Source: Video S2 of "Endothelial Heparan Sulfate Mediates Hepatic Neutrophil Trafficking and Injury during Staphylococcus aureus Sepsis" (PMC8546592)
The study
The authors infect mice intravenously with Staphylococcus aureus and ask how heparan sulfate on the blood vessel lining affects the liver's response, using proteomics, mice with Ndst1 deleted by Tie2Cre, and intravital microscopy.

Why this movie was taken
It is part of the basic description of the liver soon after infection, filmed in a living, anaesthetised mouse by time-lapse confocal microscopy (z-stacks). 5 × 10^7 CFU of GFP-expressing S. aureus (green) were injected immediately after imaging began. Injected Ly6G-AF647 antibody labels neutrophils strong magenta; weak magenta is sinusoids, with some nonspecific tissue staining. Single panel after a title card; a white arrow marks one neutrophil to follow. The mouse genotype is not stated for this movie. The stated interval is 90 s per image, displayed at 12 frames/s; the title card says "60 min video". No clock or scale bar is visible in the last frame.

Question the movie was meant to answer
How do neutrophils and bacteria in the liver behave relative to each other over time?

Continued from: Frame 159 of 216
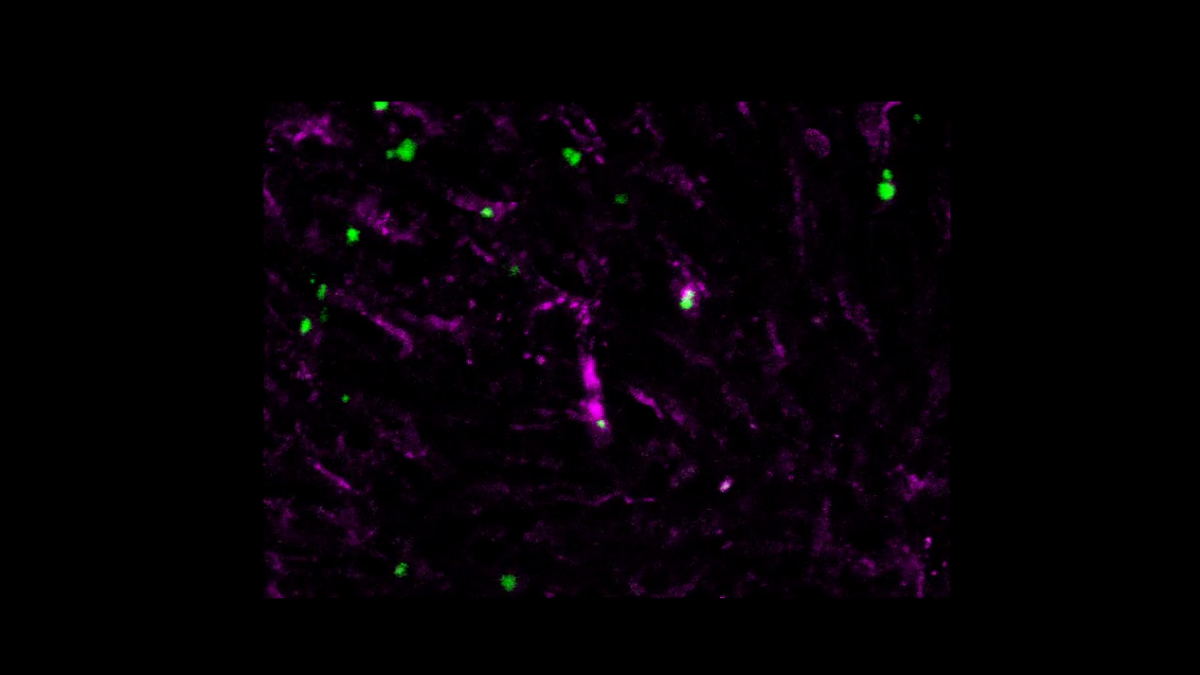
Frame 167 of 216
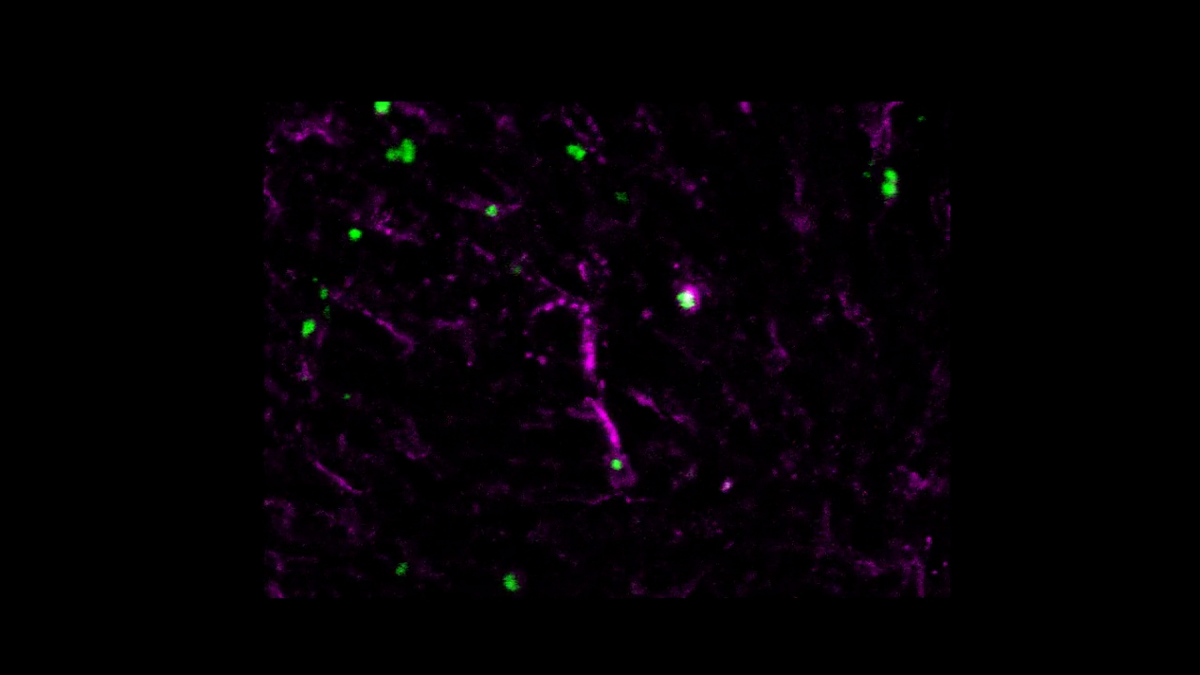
The marked neutrophil is carrying its bacteria onward while material behind it fails to follow. Over three new z-stacks (about 4.5 min by the stated interval), the GFP focus advances with a broad, weakly Ly6G-positive front, fastest in the first stack, while neighbouring foci barely move. This strengthens the case for capture. Ly6G concentrates in a thin strip behind, probably a stretched rear or tail membrane.

The upper lobe instead spreads back toward the vessel branch, leaving a beaded gap, so my picture of a retracting rear no longer holds; a second neutrophil or shed membrane fits better. The focus is compact and clear again, so its earlier dimming was more likely depth or overlap than killing.

At the second group, Ly6G stays around GFP in place, consistent with continued handling. Elsewhere, rounded profiles and a long Ly6G band on the side branch each last one stack, suggesting cells in transit. Small foci gather beside one held clump, then mostly leave, so retention there is weak.

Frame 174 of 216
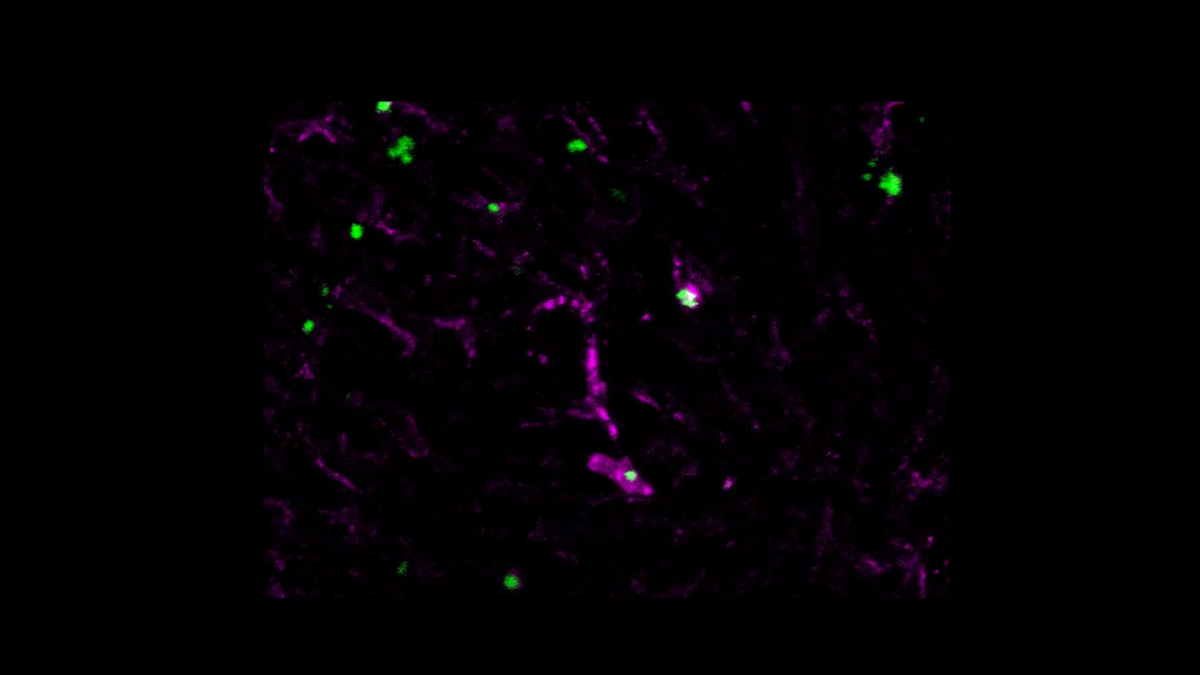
The marked neutrophil has probably pulled free of its stretched rear and turned into a crossing sinusoid with its bacteria, where a second neutrophil may have met it. Its front first narrows while the GFP focus barely moves. Within the next z-stack (about 90 s by the stated interval), the focus steps forward and lies partway along a Ly6G-positive body crossing the old path. This body is about twice the length of the marked neutrophil when first seen, and one stack later it is about a third shorter, with the focus still inside. A single cell spreading both ways at a vessel junction and then drawing in could explain this, but so sudden a gain in Ly6G fits two neutrophils overlapping end to end at least as well, one carrying bacteria and one not. The focus advancing in step with the old front still favours continued carriage.

The strip left behind shortens, and the upper lobe extends down to meet it. This favours a second neutrophil following the first over shed membrane.

At the second bacterial group, another neutrophil stops beside the GFP for one stack and leaves without visible bacteria. Elsewhere, one held clump becomes rounder and larger, probably by gaining bacteria or regrouping them.

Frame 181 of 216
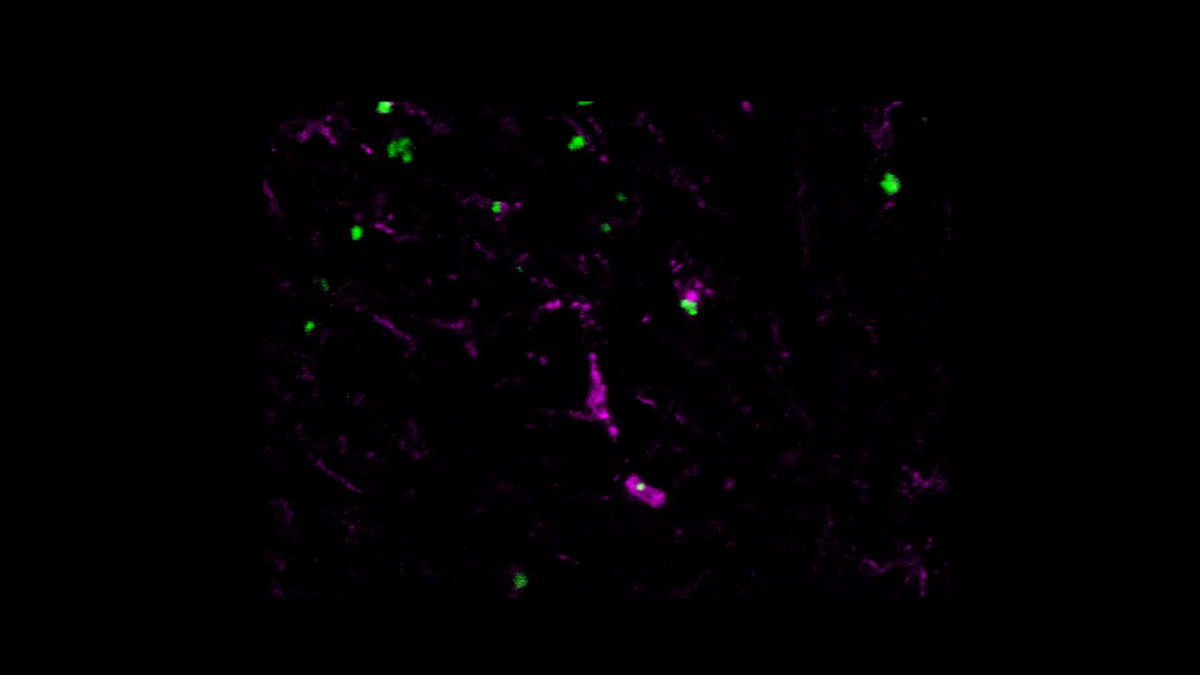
The marked neutrophil has resumed crawling along the crossing sinusoid, with its bacteria now somewhat toward its rear. Over three new z-stacks (about 4.5 min by the stated interval), the lobe behind the focus disappears first, leaving a rounded cell around bacteria that have not moved. More than a third of the Ly6G-positive area goes in that single stack, so an overlapping second neutrophil has probably left, although the cell could have drawn in a long back end. The cell then extends its other end into a short rod, and the focus advances more slowly than that front. Cell and cargo moving together after the turn strongly favour carriage over a neutrophil merely sliding across held bacteria. The focus looks smaller in the last stack, but staining across the whole tissue also falls by about 40%, so depth or signal level could explain this as well as digestion.

The material behind thickens near its lower end while its lower tip stays put, so it is not following the carrier. Its upper end seems to retract, but a dim end may simply be lost as the tissue signal falls; an adherent second neutrophil still fits.

At the second group, Ly6G alternately covers the GFP and sits beside it, with beads nearby, so contact continues without clear transport. Rounded, GFP-free neutrophils again appear for single stacks and leave.

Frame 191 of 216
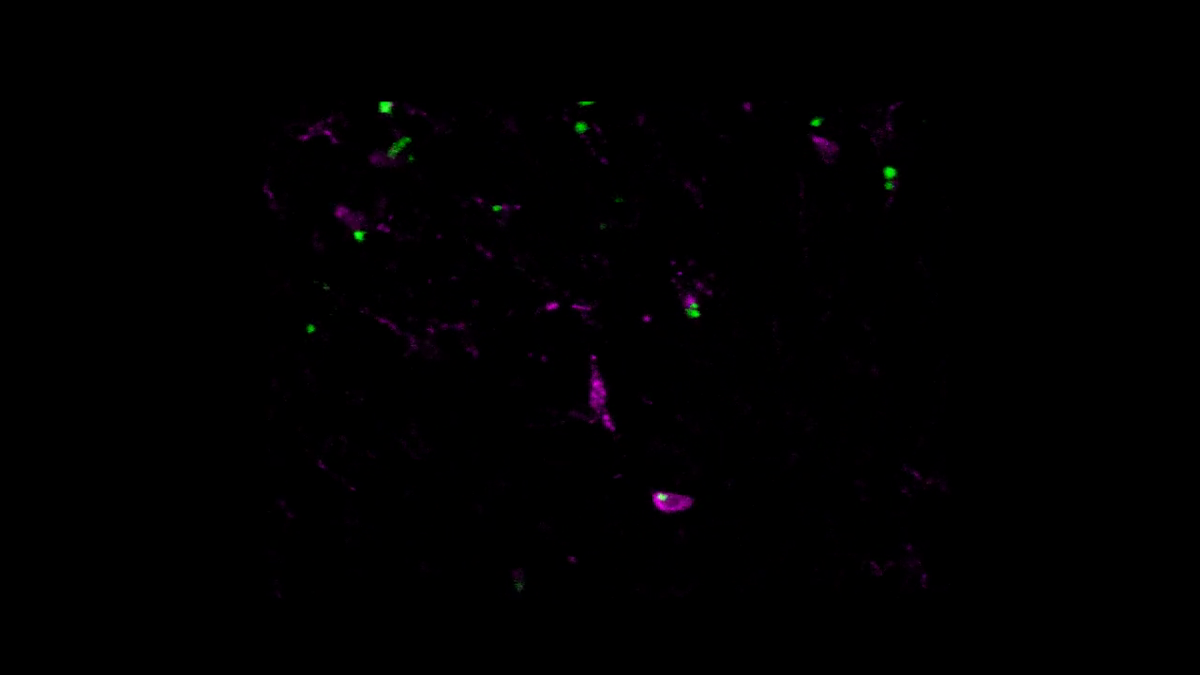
The marked neutrophil keeps crawling along the crossing sinusoid with its bacteria near its rear. Over four new z-stacks (about 6 min by the stated interval), it rounds up, extends again with a narrow tail, then draws the tail in to become a smooth oval, as expected of front protrusion alternating with actomyosin contraction behind. The GFP focus advances by roughly half a cell length and stays inside the Ly6G outline, which strongly supports uptake. It remains visible, so digestion is not shown.

A GFP-free neutrophil appears just behind for one stack, then is gone, leaving the cargo in place. The material further back barely moves; it may be a firmly adherent neutrophil or a remnant.

Elsewhere, weakly Ly6G-positive profiles come to lie beside held bacteria. One stays beside a clump that has become rod-shaped for at least three stacks, longer than most passers-by, but without clear capture. Another large focus divides into two unequal parts, probably bacteria shifting within a clump or its holder. Some faint foci dim along with sinusoid staining, so a depth change may explain their loss better than killing.

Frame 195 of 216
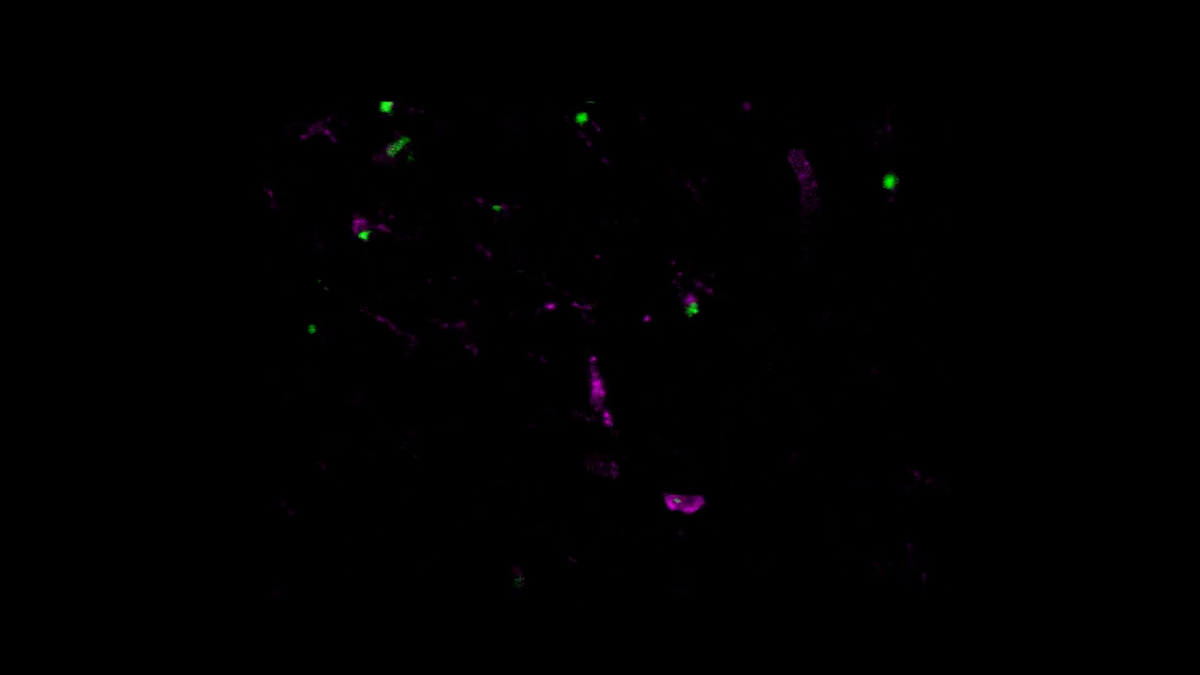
The marked neutrophil crawls on with its bacteria, now seated deeper in the cell. In the one new z-stack (about 90 s by the stated interval), the cell advances by roughly a third of its length and indents on one flank. The GFP focus moves at least as far, leaving the rear edge and becoming ringed by Ly6G, as expected of a phagosome drawn inward. The focus is also smaller and paler, with its GFP down to about a quarter, whereas held foci lose about a sixth to a third. Acidification or digestion could dim GFP, but the sinusoid staining has almost vanished too, so a change in depth within a fading field is at least as likely.

A faint, GFP-free profile, probably another neutrophil in transit or partly out of depth, appears behind it, while the older material further back stays put.

Elsewhere, a GFP focus that had appeared beside a Ly6G profile only one stack earlier is gone, and a long, faint band without visible GFP lies there now. The bacteria were therefore probably passing, and neither firm arrest nor removal by that neutrophil is shown. Another neutrophil compacts against its held focus. The divided focus is single again, so my earlier split was probably rearrangement within one clump or holder.

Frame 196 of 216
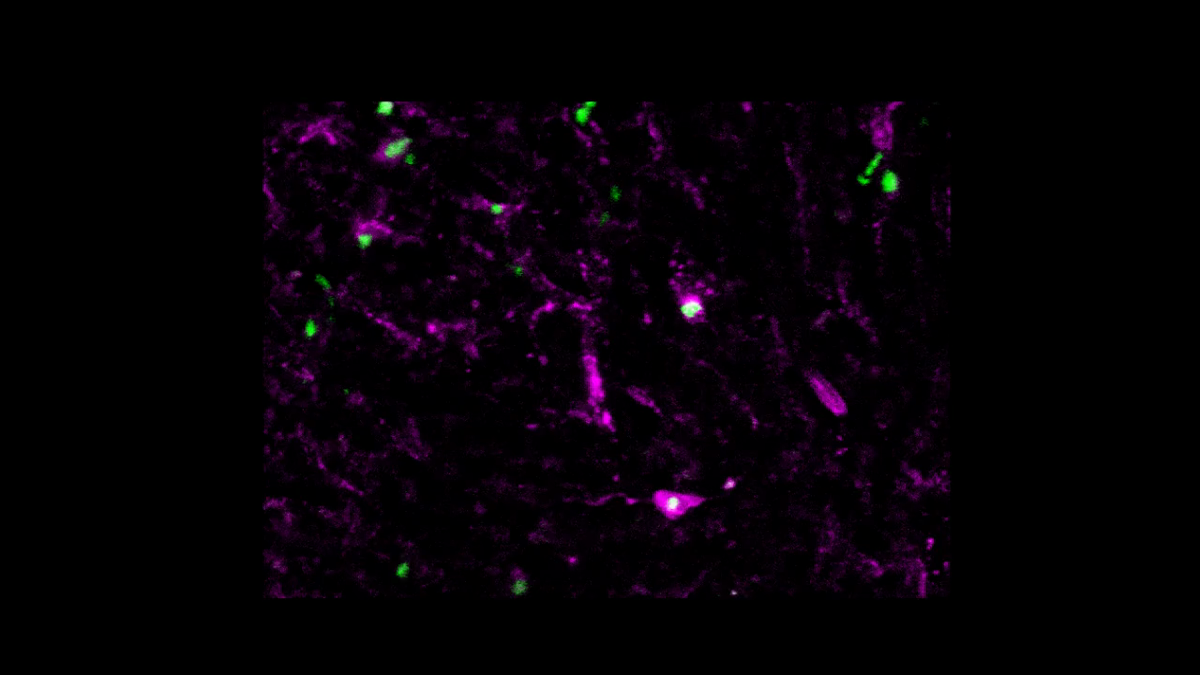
The marked neutrophil has paused, with its bacteria still inside. Over this one z-stack the cell goes from a notched oval to a wedge, with points ahead and behind, while the GFP focus hardly moves and remains ringed by Ly6G. It is probably re-extending protrusions between crawling steps, though signal from the whole tissue has recovered abruptly and also enlarges its outline. A thin, wavy strand trailing behind could be a membrane tether or simply stained sinusoid wall. GFP in the focus returns to within about a tenth of its level at first contact, and held foci brighten as well, so the last dimming was probably depth or signal level, and digestion remains unsupported.

The older Ly6G material keeps its position, but its thin upper part reappears with the tissue signal. Its shortening in the preceding stacks was therefore at least partly lost signal rather than contraction.

At the held focus with Ly6G beads beside it, Ly6G now surrounds the GFP instead of abutting it, suggesting closer wrapping, though brighter signal exaggerates this.

The long Ly6G band is gone and a rod-shaped, GFP-free neutrophil appears elsewhere, consistent with transit. A GFP rod appears beside a persistent focus, perhaps newly delivered bacteria.

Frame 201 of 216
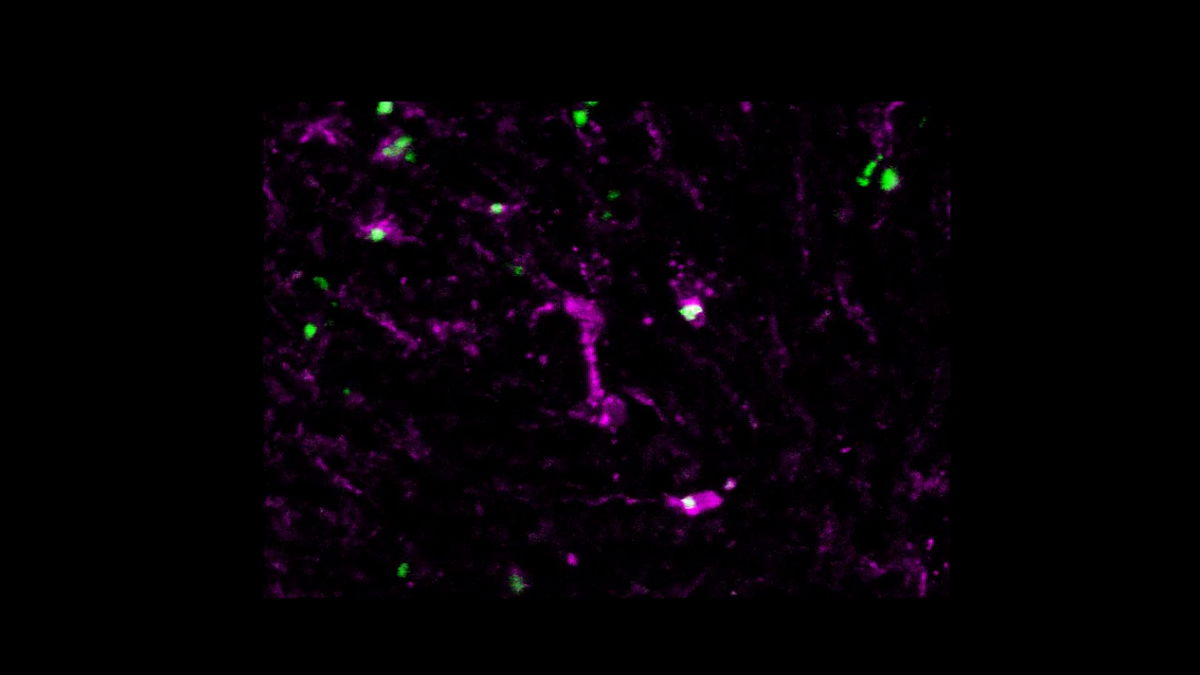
The marked neutrophil has resumed crawling with its bacteria inside. Over two new z-stacks (about 3 min by the stated interval), it first replaces its pointed front with a broad, blunt lobe, then advances as its rear narrows into a tail. The GFP focus moves forward with it by about a third of a cell length and keeps its place just behind the cell's middle, where the body meets the tail. Cargo, front and rear all advance by similar amounts, as expected if actin pushes the front ahead while contraction brings up the rear. The wavy strand behind stays in place and brightens and dims with the tissue staining, so it is more likely stained sinusoid wall than a membrane tether.

The older Ly6G material changes in the last stack: its column thins while a mass appears at the vessel branch and a paler, rounded profile at its lower end. These are probably newly arrived neutrophils, though one adherent cell may be redistributing its body.

Elsewhere, a GFP focus shifts by about its own width and becomes more centred in a star-shaped Ly6G profile, consistent with early uptake. The rod-shaped neutrophil leaves, whereas the recently arrived GFP rod stays, apparently held.

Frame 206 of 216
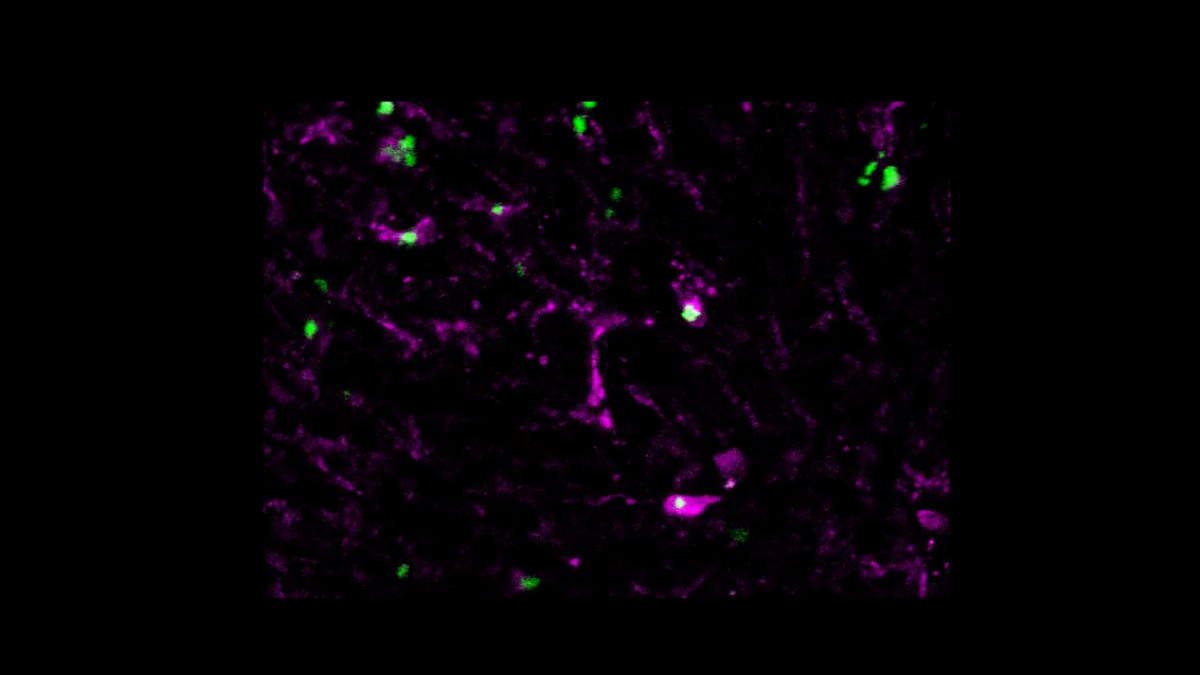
The marked neutrophil seems to be reversing polarity with its bacteria still inside. Over two new z-stacks (about 3 min by the stated interval), its blunt front narrows, then becomes a tail-like point, while the former rear broadens. The GFP focus shifts back slightly with that broad end, so actin protrusion has probably switched ends, though actual backward crawling is not yet shown.

A second neutrophil now appears to carry bacteria: the focus in the star-shaped Ly6G profile moves several times farther than nearby held foci as the cell becomes two-lobed around it. This strengthens early uptake into probable transport.

At the older Ly6G material, the lower rounded profile leaves first. The branch mass rounds up, then is replaced by a thin arm, favouring passing neutrophils over redistribution within one cell.

A GFP rod nearly vanishes for one stack and returns in place, so some earlier single-stack losses may have been depth changes. Two pale, GFP-free neutrophil profiles also appear, one beside the marked cell.

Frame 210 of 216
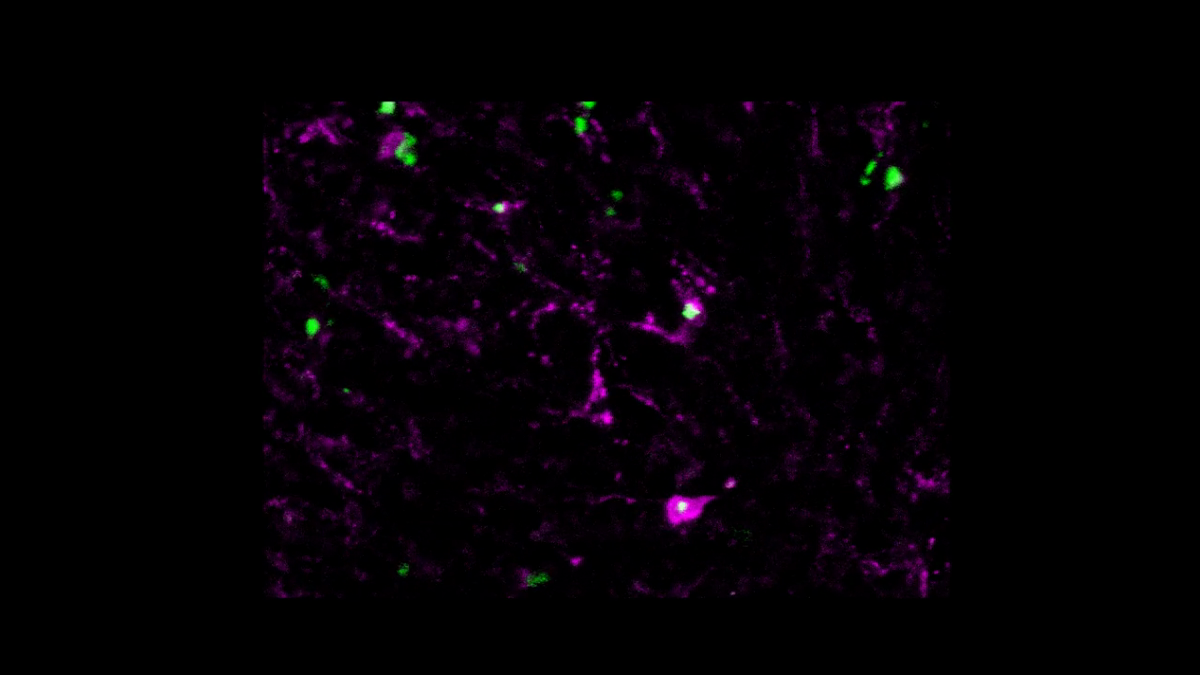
A second neutrophil is carrying bacteria along its sinusoid. In the first of two new z-stacks (about 90 s each by the stated interval), its Ly6G-positive body and GFP focus move together by nearly a cell length, while a neighbouring held focus barely shifts. This strongly supports capture. Both are gone one stack later, while the neighbour remains, so the cell probably crawled or was swept out of the imaged volume.

A GFP-free neutrophil at the vessel branch elongates along the crossing sinusoid, leaves the older column, and reaches the held, bead-flanked bacterial group. My earlier view of the arm as part of the passing traffic was incomplete: it is probably an adherent crawling cell. Chemoattractants could guide it, but the vessel's path would give the same route.

The marked neutrophil shortens and broadens around its nearly stationary cargo, keeping its pointed tail. It has probably contracted and paused, so true reversal remains unproven. The pale neighbouring profiles have left.

